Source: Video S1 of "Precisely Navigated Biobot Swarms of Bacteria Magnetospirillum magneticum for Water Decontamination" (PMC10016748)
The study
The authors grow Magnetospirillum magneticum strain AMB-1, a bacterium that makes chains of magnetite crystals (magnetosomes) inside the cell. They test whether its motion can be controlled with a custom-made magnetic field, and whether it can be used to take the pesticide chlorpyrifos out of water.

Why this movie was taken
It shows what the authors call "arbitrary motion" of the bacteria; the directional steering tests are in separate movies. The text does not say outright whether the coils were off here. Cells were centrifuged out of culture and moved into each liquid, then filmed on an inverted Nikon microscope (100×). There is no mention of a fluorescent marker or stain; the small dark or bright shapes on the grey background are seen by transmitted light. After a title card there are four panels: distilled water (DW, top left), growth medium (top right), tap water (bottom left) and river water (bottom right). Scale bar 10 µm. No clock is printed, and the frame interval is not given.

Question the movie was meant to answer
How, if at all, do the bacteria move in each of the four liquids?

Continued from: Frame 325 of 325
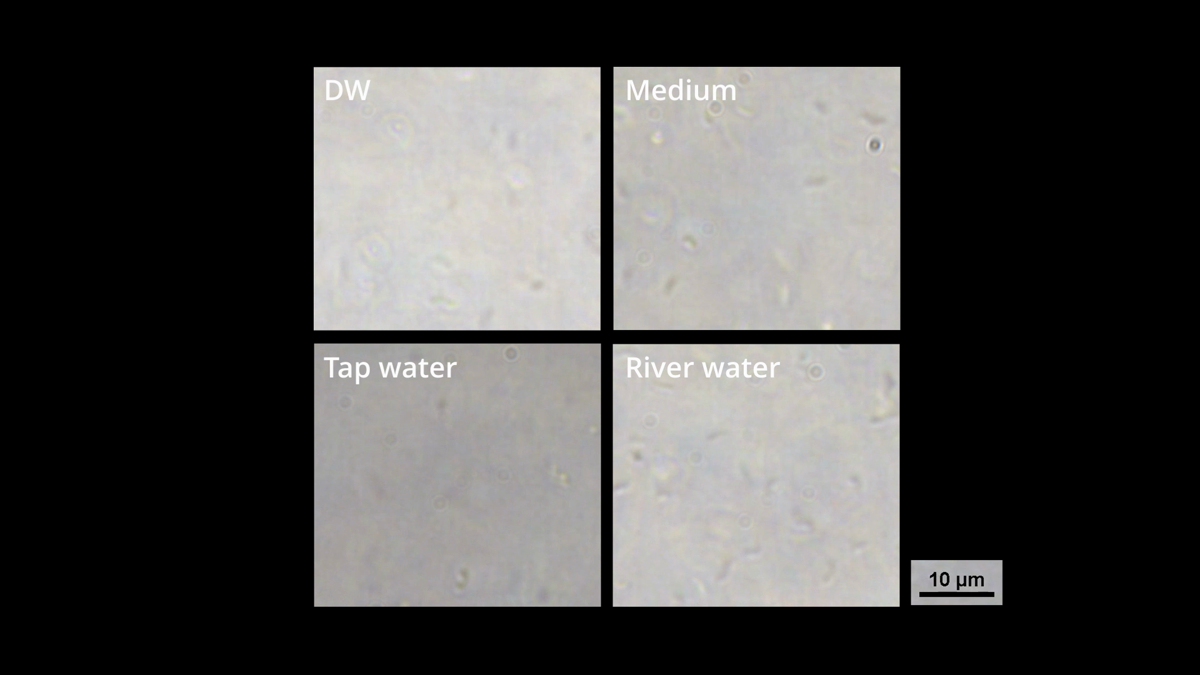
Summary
AMB-1 swims by rotating the flagella that other work places at its poles (PMC11293504), probably powered by proton motive force. Its magnetosome chain can align the cell but supplies no thrust. After the title card, cells are visible in all four liquids by frame 76, and by frame 102 some are swimming lengthwise in each. Tap water has few, faint cells but long runs: about 19 µm (frames 76–97), about 37 µm (frames 173–223), and crossing courses at frames 257–306. Medium shows runs of 20–25 µm (frames 102–119, 279–292), a right-angle turn (frames 122–136), a reversal (frames 166–187) and a swimmer that stops for good (frame 234). In distilled water, cells pass in opposing directions (frames 102–119, 134–151). In river water, one cell swims about 33 µm, nearly straight (frames 258–325). Many other cells rock, tip on end or hold position, probably stuck to glass, though weak motors are possible. No clock is shown, so times are frame numbers only.

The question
The movie answers partly. AMB-1 swims in all four liquids by lengthwise runs, alongside pivoting and stationary cells. The evidence is clear in distilled water, medium, river water and tap water alike, because swimmers pass fixed neighbours on differing headings. Steering looks weak or absent: headings spread widely here, whereas in the companion steering movies for distilled water and medium most runs share the joystick direction. Runs in distilled water and medium still favour one side modestly, so a residual field or slight flow remains possible, and the coils' state is unknown. Without the frame interval, and with panels that seem to have been re-timed separately, speeds cannot be given or liquids ranked. Without killed controls, the fraction of live, motile cells remains unknown.

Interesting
A cell in medium climbs, pauses, and backs away along nearly the same line (frames 156–187). Motor switching at both poles is the likely cause; I am fairly sure of the reversal, less sure that the cell did not flip in depth while compact. Faster imaging with labelled flagella would tell.

Another medium cell swims in and halts within a few frames, then keeps site and tilt from frame 234 to 325. This is the most direct sign that adhesion removes swimmers. Two cells in distilled water (one at frames 124–242, a neighbour from about frame 223) and one in river water (throughout) repeatedly switch between rod and compact spot near one site, probably held loosely at one pole. Collapsing the proton motive force with CCCP, or using flagellar mutants, would separate motor-driven pivoting from thermal motion; coated glass would test adhesion.

Swimming persists in distilled water (frames 76–325), so cells may be burning stored reserves; AMB-1 is known to store polyhydroxybutyrate when grown with oxygen (PMC10310966). The motility is well supported, but the energy source is a guess. Tracking swimmers for hours after washing, with reserve-deficient mutants and a membrane-potential dye, would test it.

